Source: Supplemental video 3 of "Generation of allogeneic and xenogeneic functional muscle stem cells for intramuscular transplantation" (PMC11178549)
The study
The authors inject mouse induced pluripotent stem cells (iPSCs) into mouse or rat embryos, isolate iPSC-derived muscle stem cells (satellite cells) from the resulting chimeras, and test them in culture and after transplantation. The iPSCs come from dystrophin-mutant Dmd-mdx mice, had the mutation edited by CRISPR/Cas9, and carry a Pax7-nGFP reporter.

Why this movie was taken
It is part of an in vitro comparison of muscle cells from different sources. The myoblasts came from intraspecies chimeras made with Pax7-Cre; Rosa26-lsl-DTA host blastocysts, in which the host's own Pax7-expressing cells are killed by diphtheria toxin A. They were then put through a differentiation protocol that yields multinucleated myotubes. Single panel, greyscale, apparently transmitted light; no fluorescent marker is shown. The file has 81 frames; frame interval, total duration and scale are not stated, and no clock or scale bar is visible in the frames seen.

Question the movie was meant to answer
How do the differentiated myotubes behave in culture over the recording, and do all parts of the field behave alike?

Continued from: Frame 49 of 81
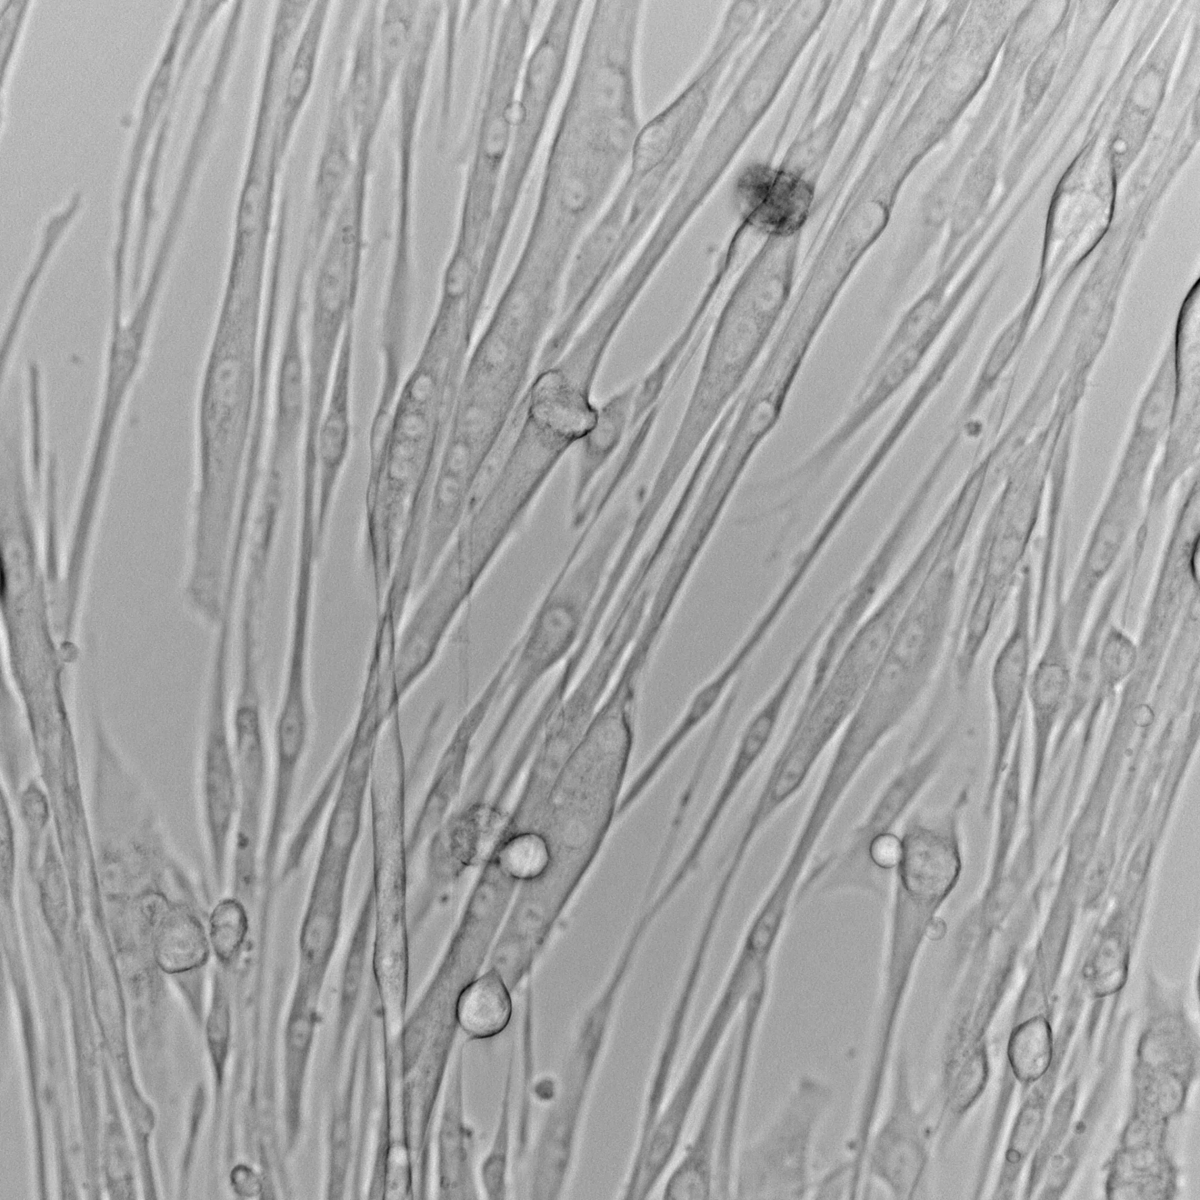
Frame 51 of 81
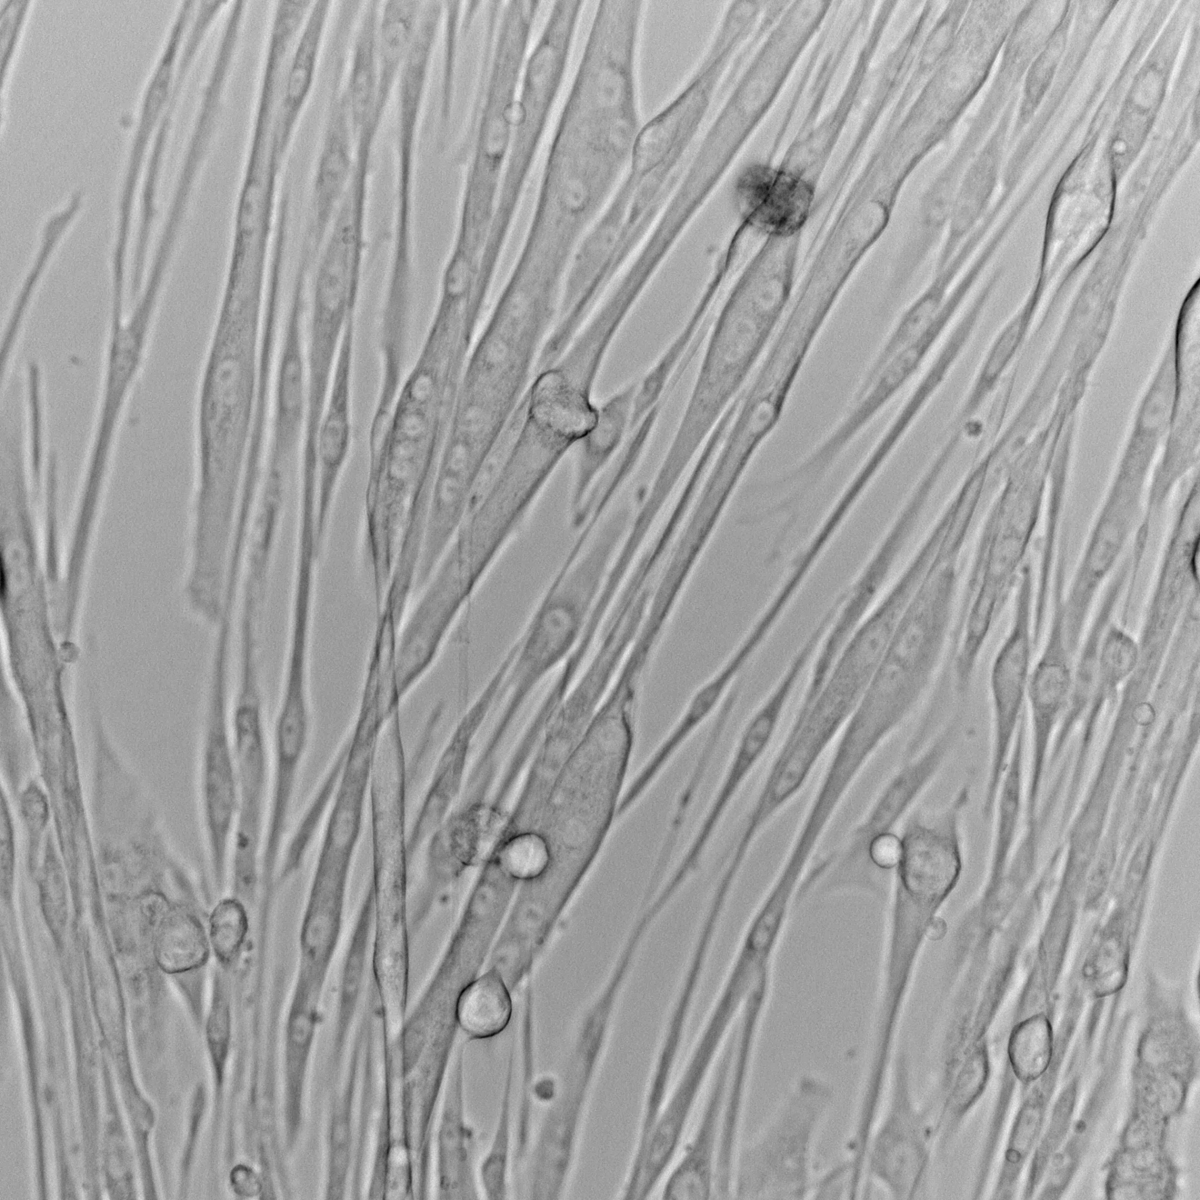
The frame 38 fibre makes a fourth, weaker pull on schedule. At frame 50 its lower nuclei step toward the narrow crossing fibre, about a third as far as before, six frames after the frame 44 twitch. They remain partly displaced at frame 51 instead of snapping back. Less calcium released, or slower detachment of cross-bridges, would give a smaller and more lasting pull; a small slip of the fibre's anchorage would also leave the nuclei shifted.

The outermost bundle goes through almost a whole beat in these two steps, extended at frame 49, fully shortened at frame 50 and mostly re-extended at frame 51. Its pace is therefore near the limit that this frame interval can resolve. The line by the spindle-shaped cell shortens at frame 51.

The blunt-ended tube and most wide multinucleated tubes are still. With several rhythms side by side, I see no sign of a shared pacemaker.

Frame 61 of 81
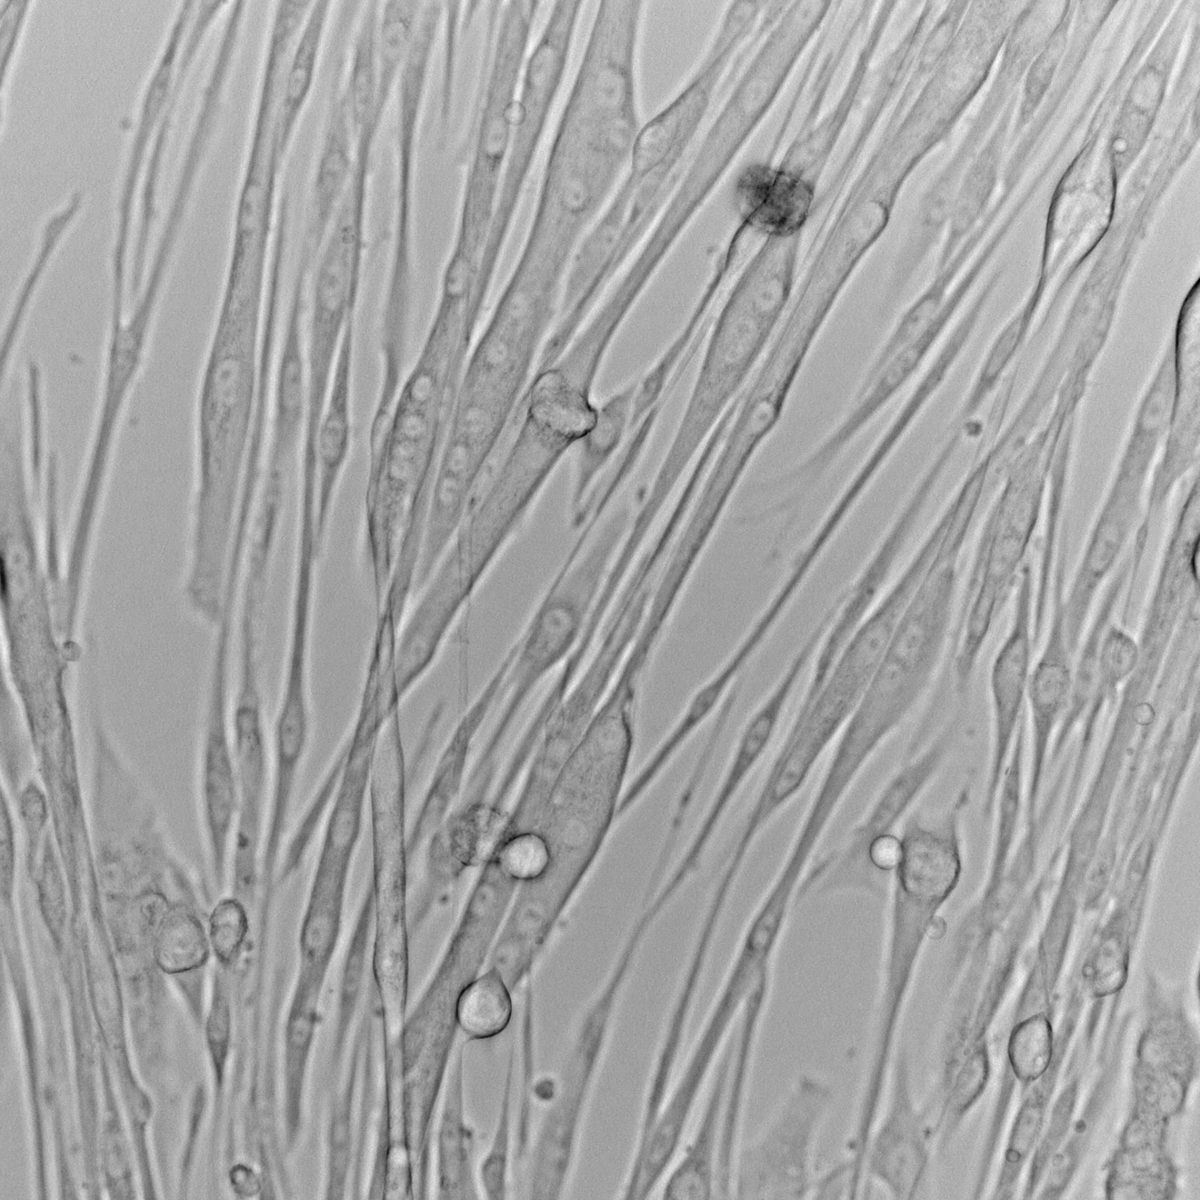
The outermost bundle beats on, but the frame 38 fibre falls silent. The bundle is shortened around frames 53, 55, 57 and 61. It regains its full extended length at frames 51 to 52 and again at 58 to 59, while in between it relaxes only partly before the next pull. Incomplete relaxation is expected when calcium releases come faster than the fibre can clear calcium and re-lengthen, although a brief full extension could fall between frames.

The frame 38 fibre, after pulls at frames 33, 38, 44 and 50, makes no further twitch. Its nuclei stay sharp and lie slightly nearer the crossing than before the frame 50 pull. Its activity was a short run, perhaps ended by depletion of stored calcium or loss of membrane excitability.

The thin fibre at the gap edge twitches at frames 53, 55 and 60. The clump and its partner fibre jerk together at frame 60. The wide multinucleated neighbours keep their nuclear spacing and smooth edges, so fusion and alignment alone have not produced coordinated beating here.

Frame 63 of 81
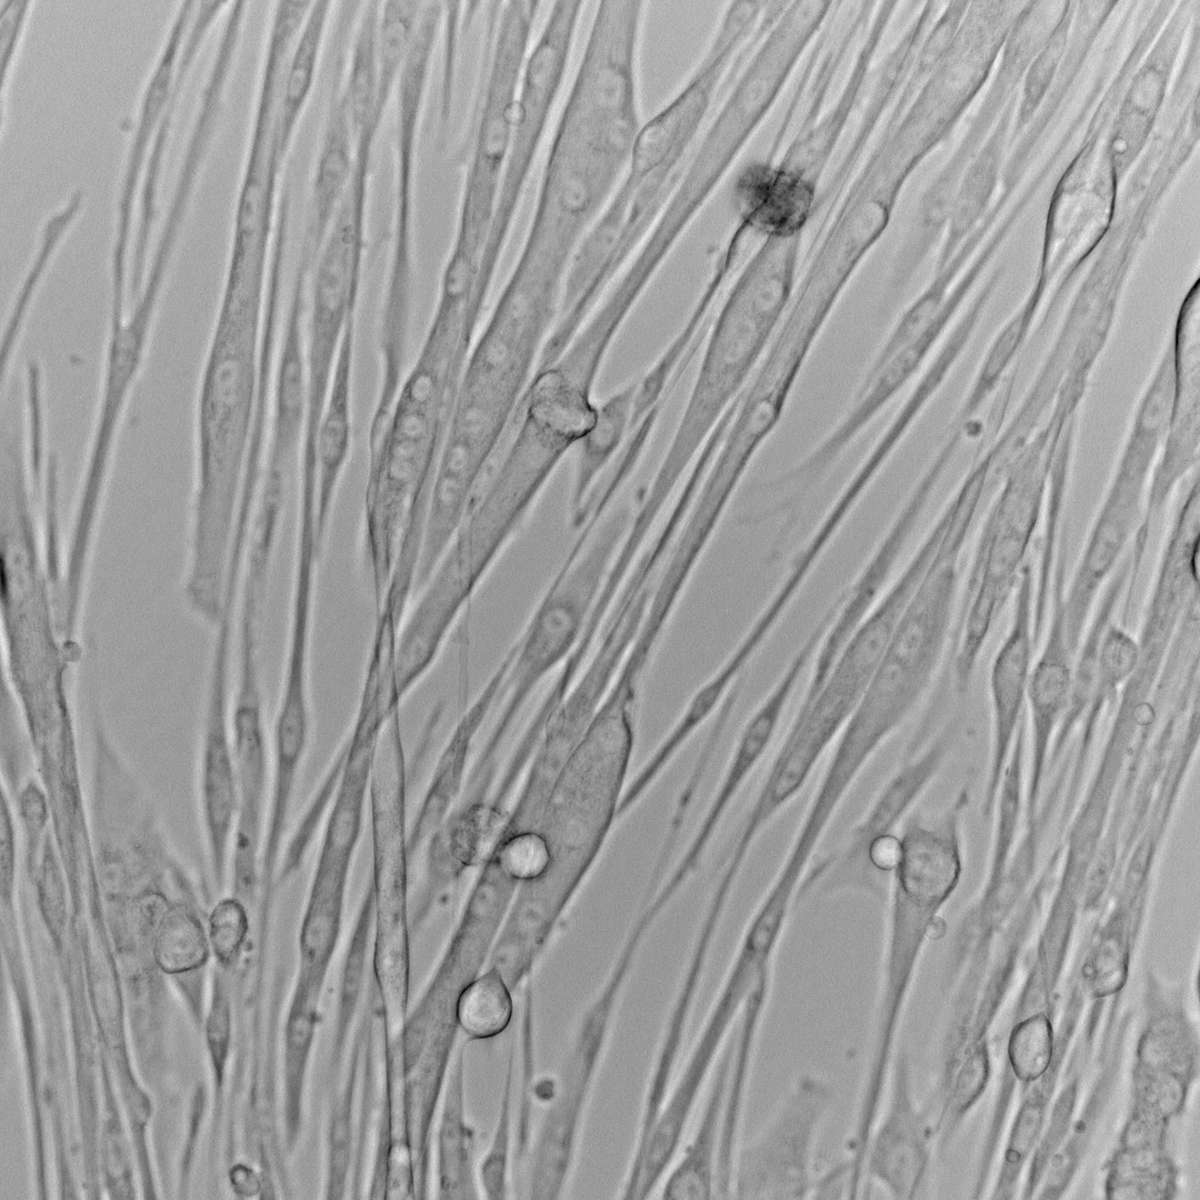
The wide multinucleated tube beside the narrow crossing fibre probably twitches. At frame 62 the lower, tapering end of that tube is pulled up along its own axis, the tube shifts slightly sideways, and the lower part of the narrow crossing fibre swings toward it by about a quarter of a nuclear length. By frame 63 both are nearly back. The crossing fibre's upper part, where it meets the frame 38 fibre, hardly moves. The rounded cell at the lower edge of the wide tube is carried the same way, and the round cell higher on the tube moves about half as far, so the movement fades with distance from the tapering end.

Such a fast pull and recoil fits one calcium release followed by rapid SERCA reuptake. Because the crossing fibre is deflected sideways while the wide tube's end moves along its axis, the crossing fibre is probably dragged by its neighbour, which had looked silent until now. A source outside the view remains possible.

The frame 38 fibre does not fire with it. The outermost bundle, shortened at frame 61, extends at 62 and shortens again at 63, so it continues at its own pace.

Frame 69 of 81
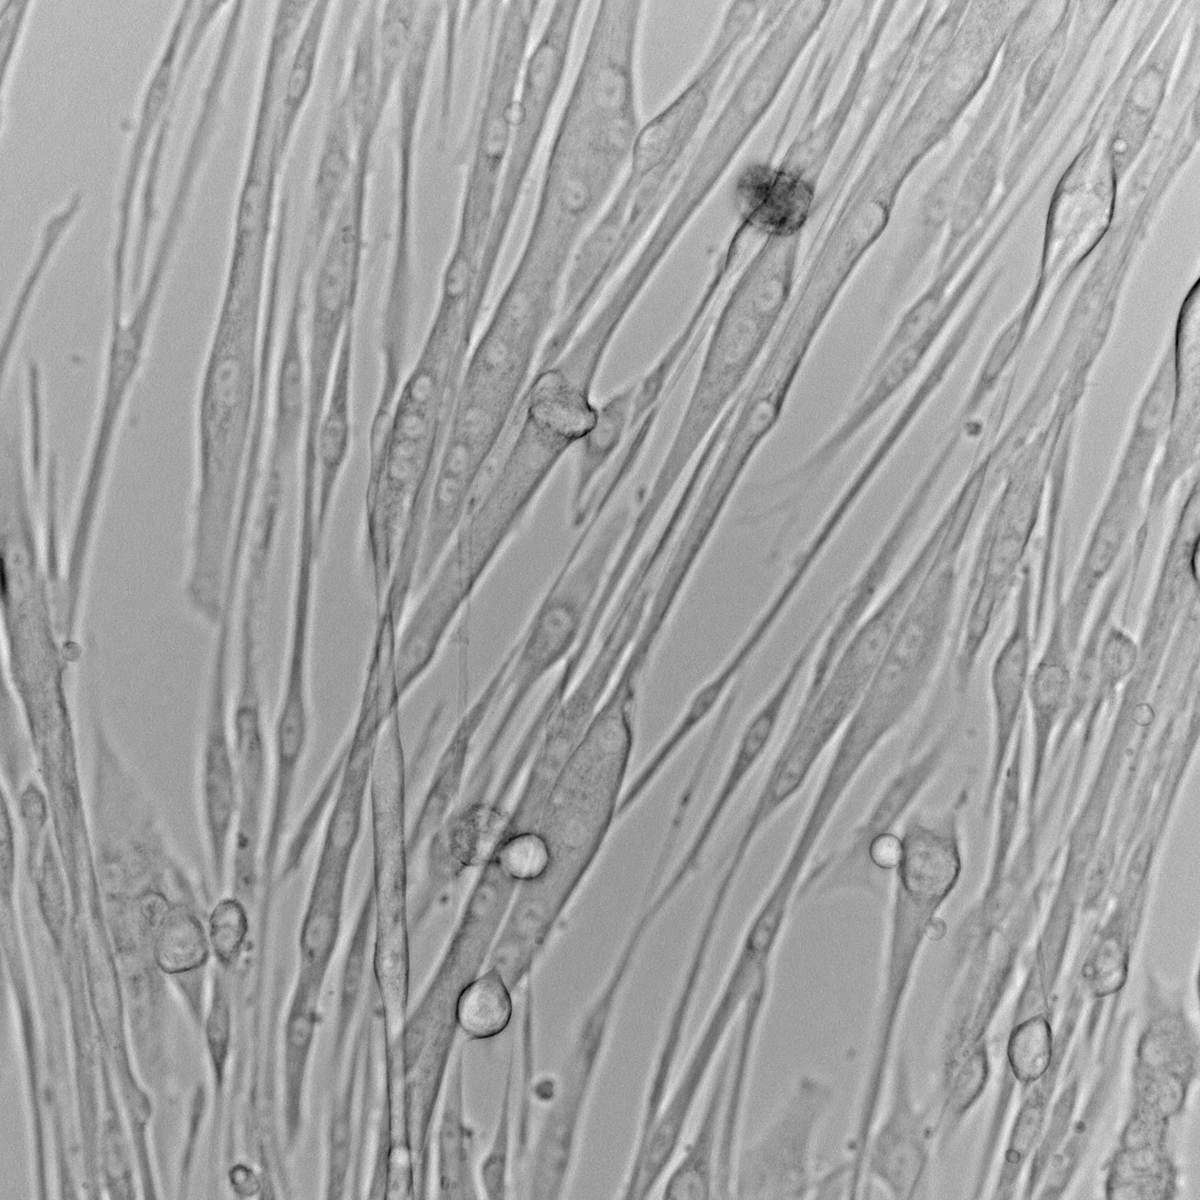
The wide tube and the narrow crossing fibre settle after their frame 62 twitch, while other fibres stay active. The crossing fibre returns close to its resting course, with only a slight deflection at frame 69, and the rounded cell at the wide tube's lower edge stays put. The deflection left no lasting shortening or detachment, as expected if calcium was cleared and the cross-bridges released.

The outermost bundle beats twice more, extended at frames 65 and 68 and shortened at 67 and 69. The clump and its partner fibre jerk at frame 64, and the thin fibre at the gap edge twitches at 64 and 68. The line by the spindle-shaped cell shortens at frame 65. These timings do not match, so each group probably has its own trigger.

The frame 38 fibre keeps its nuclei in place. The twitch of the wide tube did not start a train of contractions, so a fibre able to contract may look silent for most of the recording.

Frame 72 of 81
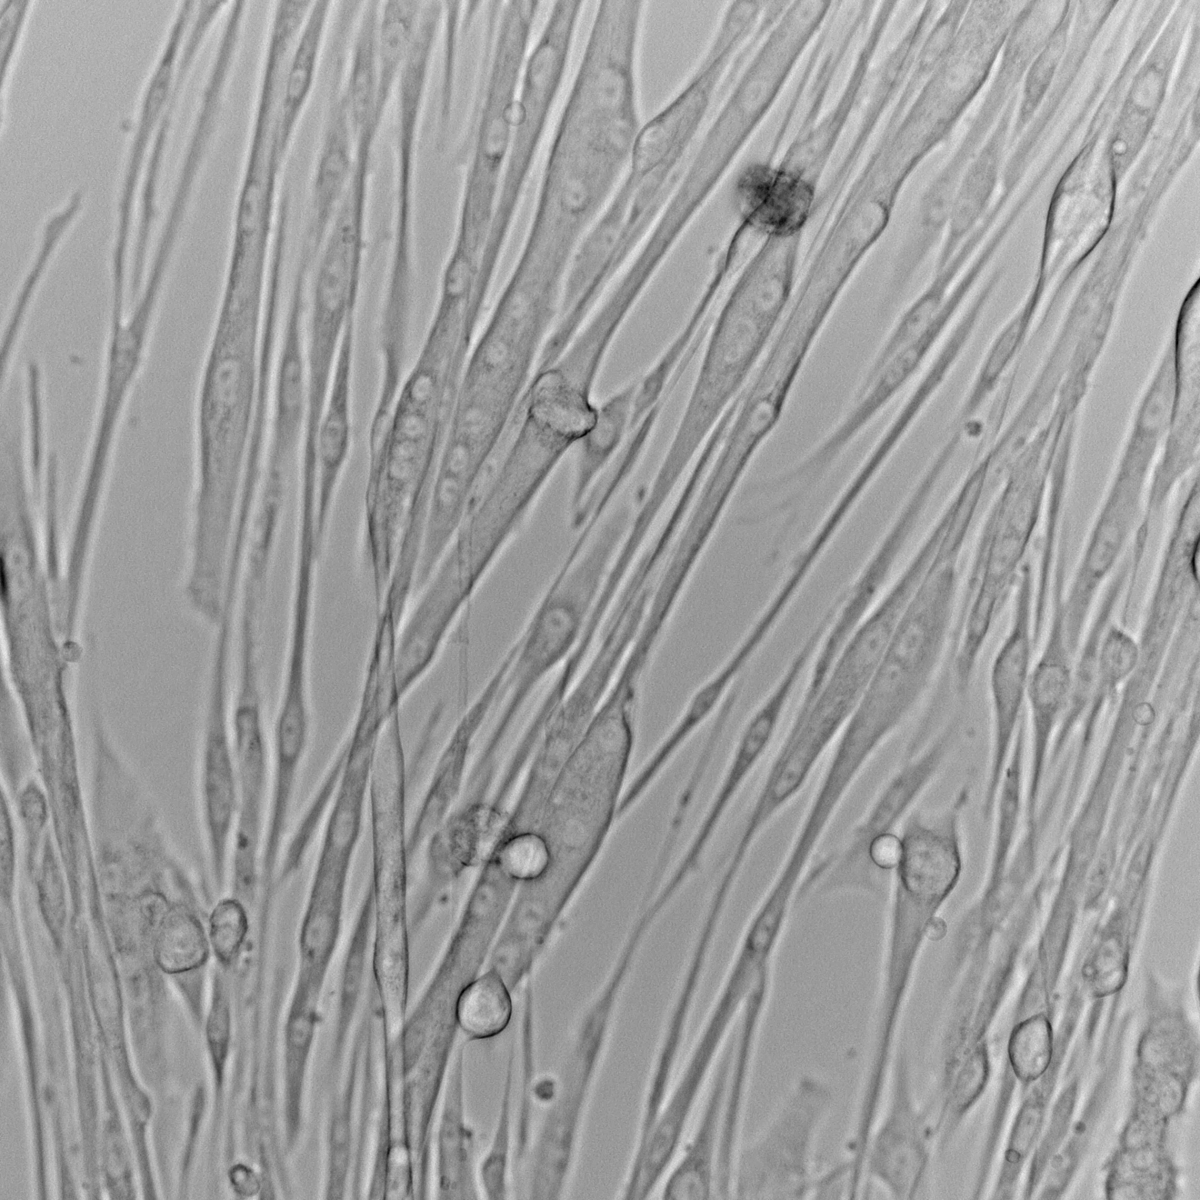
The slender fibres below the bright spindle-shaped cell are working, not merely flickering. At frame 70 the spindle-shaped cell is drawn away from the rounded pair, and by frame 72 it and the fibre below it have slid toward the pair, which moves to meet them. Opposed movement at the two ends of the line indicates shortening between them, and a focus change would not produce it. The shifts are small, up to about a tenth of a nuclear length, so this is a weak contraction in thin fibres.

The outermost bundle makes another beat, extended at frame 70 and shortened again by frame 72. Its timing and that of the spindle-shaped cell's line show no consistent relation over the recording so far, so they probably respond to separate calcium releases.

The dark clump, the broad tube beneath it and the frame 38 fibre hold their places, and the wide tube that twitched at frame 62 stays quiet. Contraction still does not visibly spread between neighbours.

